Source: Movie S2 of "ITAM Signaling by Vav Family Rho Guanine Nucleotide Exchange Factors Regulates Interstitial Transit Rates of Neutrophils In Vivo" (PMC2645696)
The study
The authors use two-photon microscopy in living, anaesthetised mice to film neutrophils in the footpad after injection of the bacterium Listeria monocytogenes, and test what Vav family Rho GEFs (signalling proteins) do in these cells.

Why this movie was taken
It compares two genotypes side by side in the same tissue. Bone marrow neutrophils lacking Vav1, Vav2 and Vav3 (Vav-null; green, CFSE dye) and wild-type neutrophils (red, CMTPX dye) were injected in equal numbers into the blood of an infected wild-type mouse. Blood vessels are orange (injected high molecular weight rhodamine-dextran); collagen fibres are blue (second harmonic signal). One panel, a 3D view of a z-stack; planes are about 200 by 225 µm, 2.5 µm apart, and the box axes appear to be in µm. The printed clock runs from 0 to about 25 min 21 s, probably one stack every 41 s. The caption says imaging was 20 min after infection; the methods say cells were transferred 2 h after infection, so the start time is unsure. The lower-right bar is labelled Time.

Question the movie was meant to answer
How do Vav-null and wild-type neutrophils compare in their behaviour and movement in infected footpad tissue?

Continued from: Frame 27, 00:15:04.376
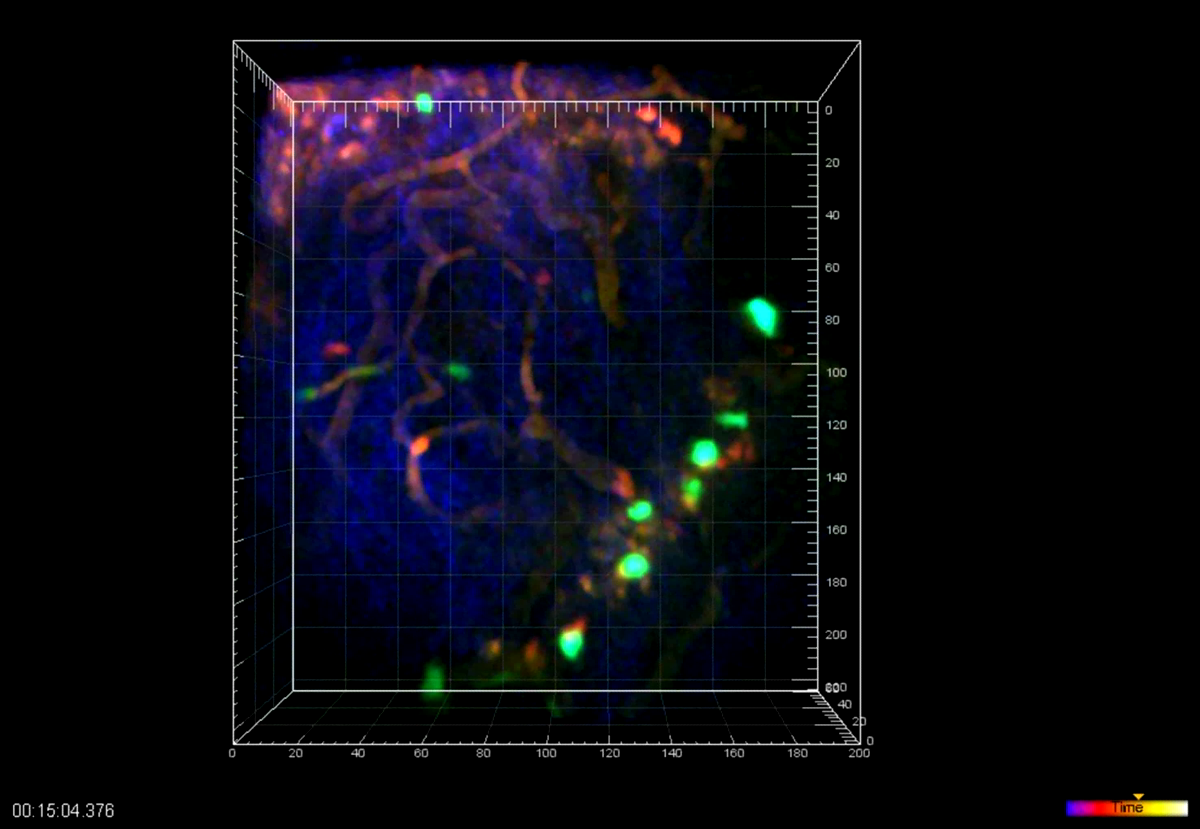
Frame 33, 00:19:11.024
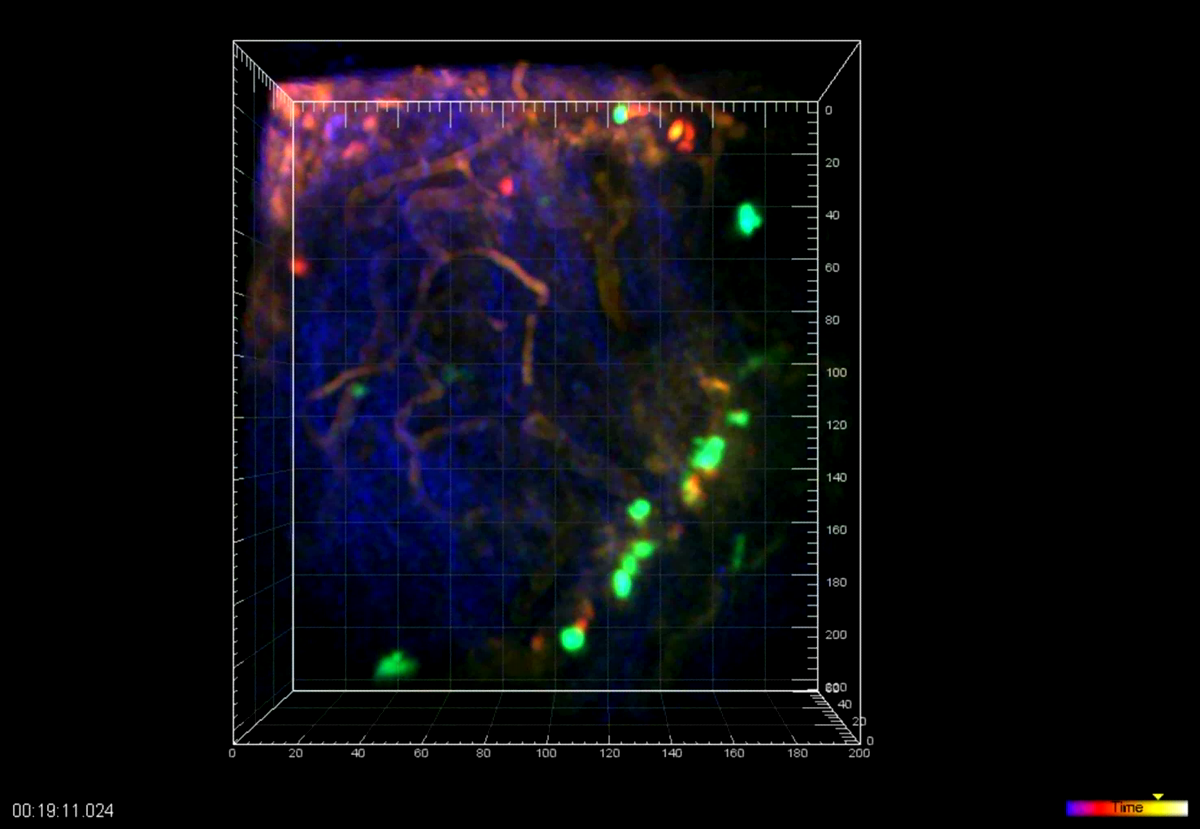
Neutrophils of both genotypes are now migrating persistently, while the venule keeps trapping others. The uppermost Vav-null cell travels about 37 µm in 4.1 min (9 µm/min) well away from the venule, so it is probably extravascular. Two wild-type cells, one among the capillaries and one below the upper vessels, cover about 34 and 38 µm (8–9 µm/min). A fainter Vav-null cell leaves the capillary where it lay stretched and follows the first of these wild-type cells' turn-off, moving nearly 30 µm in 2 min (about 13 µm/min) before it dims at the tissue edge. All four head broadly toward the upper or outer tissue, which revives the idea of a shared cue or path. A Vav-null cell beyond the venule's lower end elongates and crawls about 16 µm in another direction. In these few cells, Vav loss does not visibly slow or misdirect crawling.

Two elongated Vav-null signals lie in the winding capillary in one stack only, so these cells also seem to deform in transit. Another Vav-null signal appears in the vessel feeding the junction, then probably settles in the lower arm. The junction's wild-type cell leaves, showing reversible attachment.

From about 15:45 a new haze rises beside the venule's upper arm, strongest next to the vessel and weaker farther out, while collagen signal stays level. That pattern fits dextran leaking from this stretch.

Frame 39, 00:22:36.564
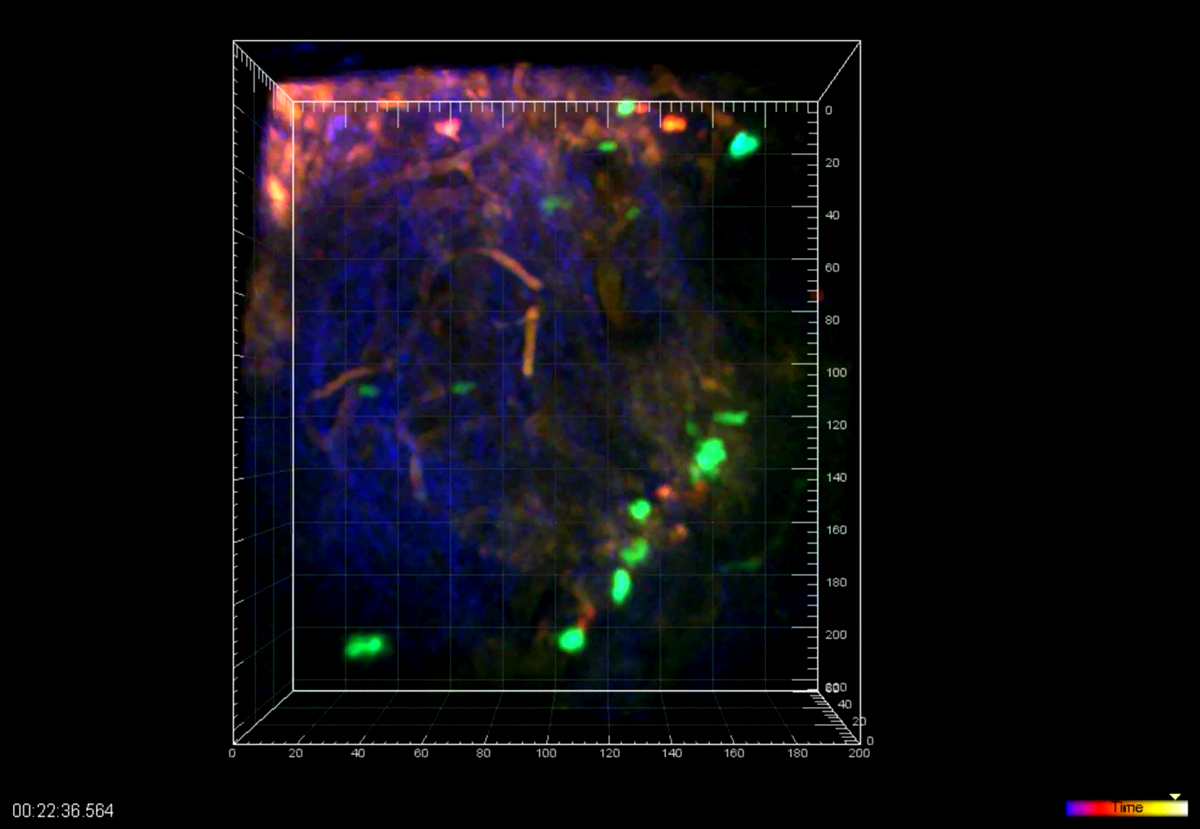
The migrating neutrophils keep a steady direction, while the venule still holds its captured cells. Over 3.4 min the uppermost Vav-null cell crawls about 28 µm (8 µm/min) and two wild-type cells about 26 and 30 µm (8–9 µm/min), all still toward the upper tissue. That supports a shared cue, though tissue structure could also guide them. The Vav-null cell beyond the venule's lower end is slower, netting about 13 µm as it swings its elongated body and turns, probably repolarising. Two Vav-null cells among the capillaries creep only about 4–7 µm, so slow and fast crawling coexist within this genotype.

Most Vav-null cells at the bend and lower arm stay put, although a middle cell in the lower arm is no longer distinct. Brief, narrow wild-type signals in the upper vessels suggest passing cells.

One capillary's dextran column breaks up within 41 s, then refills and brightens, perhaps as blood cells transiently plugged it. Neighbouring capillaries become harder to see mainly because the tissue around them brightens; their own dextran signal hardly drops, so nothing here shows that they lost flow. Dextran is spreading through the tissue away from the venule, as continued leakage would predict.

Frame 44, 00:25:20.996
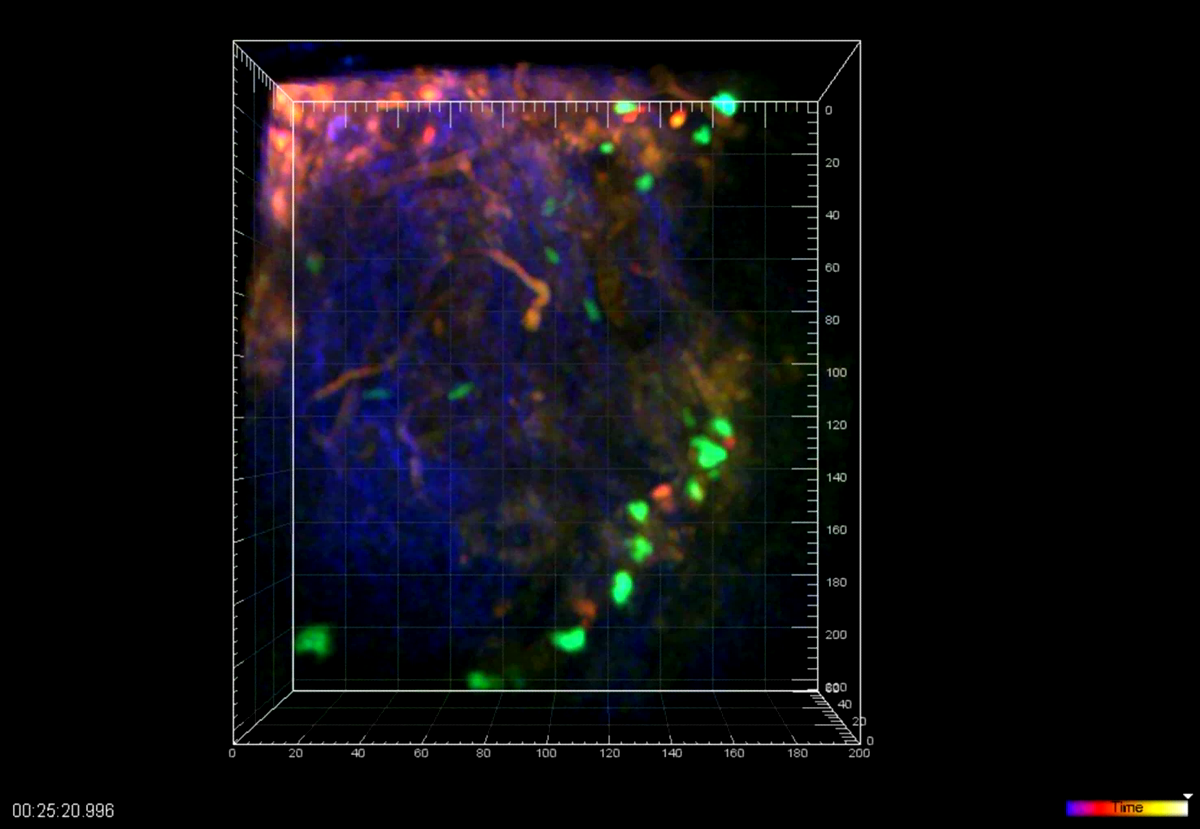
Neutrophils of both genotypes are still adhering and crawling, each at its own pace. The uppermost Vav-null cell nets about 16 µm (6 µm/min), taking shorter steps as it nears the edge of the imaged volume. The wild-type migrant beside the upper vessels stretches out a tail, compacts again and keeps going toward the tissue edge, netting about 13–15 µm (5–6 µm/min); a second, smaller wild-type signal appears behind it and moves the same way. The other wild-type migrant also advances, by roughly 15–20 µm, although bright spots around it make it harder to follow. The elongated Vav-null cell beyond the venule's lower end speeds up to about 7 µm/min (19 µm), showing that its earlier turn was a pause.

The venule keeps its captured cells. At its upper end, an elongated Vav-null cell becomes compact as a wild-type cell joins it and stays for over 80 s. Another Vav-null signal in the lower arm is present in one stack only, consistent with rolling. Others appear abruptly near the upper vessels and hold for about 2 min.

The broken capillary dextran column rejoins, then its far end retreats about 20 µm, probably slow, obstructed or reversed flow. Haze beside the venule stays at the level it had reached.

In this small sample, Vav loss visibly prevents neither arrest nor crawling; extravasation and subtler defects remain unresolved.

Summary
Blood flow delivers neutrophils to the infected footpad; some pass through, others arrest on venule walls, and some later crawl. At 0:00 vessels were sharply outlined and few transferred cells were present. By 2:44 two Vav-null cells had held at the venule's upper bend for about 2 min, while wild-type signals came and went beside them, probably rolling or flowing. By 10:16 about seven bright Vav-null cells and about six wild-type signals lined the venule, and numbers stayed similar to 15:04. Attachment was reversible, since cells of both genotypes held for minutes and then left. From about 11:40 some cells of each genotype crawled persistently. Between 15:04 and 22:37 one Vav-null and two wild-type cells moved at about 8–9 µm/min toward the upper tissue; all three kept moving to 25:21, at roughly 5–7 µm/min. Meanwhile dextran haze built up around the junction and among the upper vessels from about 7:30, and beside the venule's upper arm from about 15:45, then spread outward. Collagen signal stayed nearly level, so inflammatory leakage is the likely cause. Several crawlers were probably extravascular, but no wall crossing was resolved.

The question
The movie answers this partly. Vav-null neutrophils reach infected tissue, arrest in the venule for minutes (2:44, 10:16, 19:11, 25:21), change shape and crawl. Tracked speeds overlap with wild type at 8–9 µm/min in the same broad direction (15:04–22:37), and one fainter Vav-null cell reached about 13 µm/min just behind a wild-type cell; slow and pausing cells occur in both genotypes. Vav1–3 are therefore not strictly required for arrest or interstitial-type crawling here, and no clear motility defect is visible. Other work does give Vav proteins a part: Vav1-null neutrophils crawl less in cremaster venules, and Vav1/Vav3-null neutrophils show integrin-dependent adhesion and spreading defects (PMC6321979). A milder defect could be missed, since few cells, one field, unresolved depth and no dye swap leave moderate differences, extravasation and bacterial killing untested.

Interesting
1. Numbers held in the venule are similar for the two genotypes up to about 15 min, but later about seven Vav-null cells stand out against about four clear wild-type cells. Wild-type cells may leave sooner, or the growing rhodamine haze and overlapping Vav-null cells may hide them. Confidence in an adhesion difference is low. Swap dyes, use a far-red vessel tracer, measure both genotypes in blood, and score dwell time and wall crossing with an endothelial label.

2. Haze is strongest next to the venule where neutrophils are held and falls off with distance, while the capillaries themselves keep their dextran. This makes local leakage fairly sure, but whether neutrophils cause it is not. Stationary round spots also brighten in the upper tissue from about 10:16. They may be resident phagocytes taking up dextran, as dermal perivascular macrophages do in mouse ear skin (PMC4961461), though some could be CMTPX-labelled cells. Use a far-red dextran, a macrophage reporter, and neutrophil depletion or uninfected controls.

3. One capillary's dextran column breaks, refills and retreats between about 19 and 25 min, suggesting plugging or redirected flow. Confidence is low at 41 s per stack. Use fast line scans of red cell flow with labelled neutrophils and platelets.

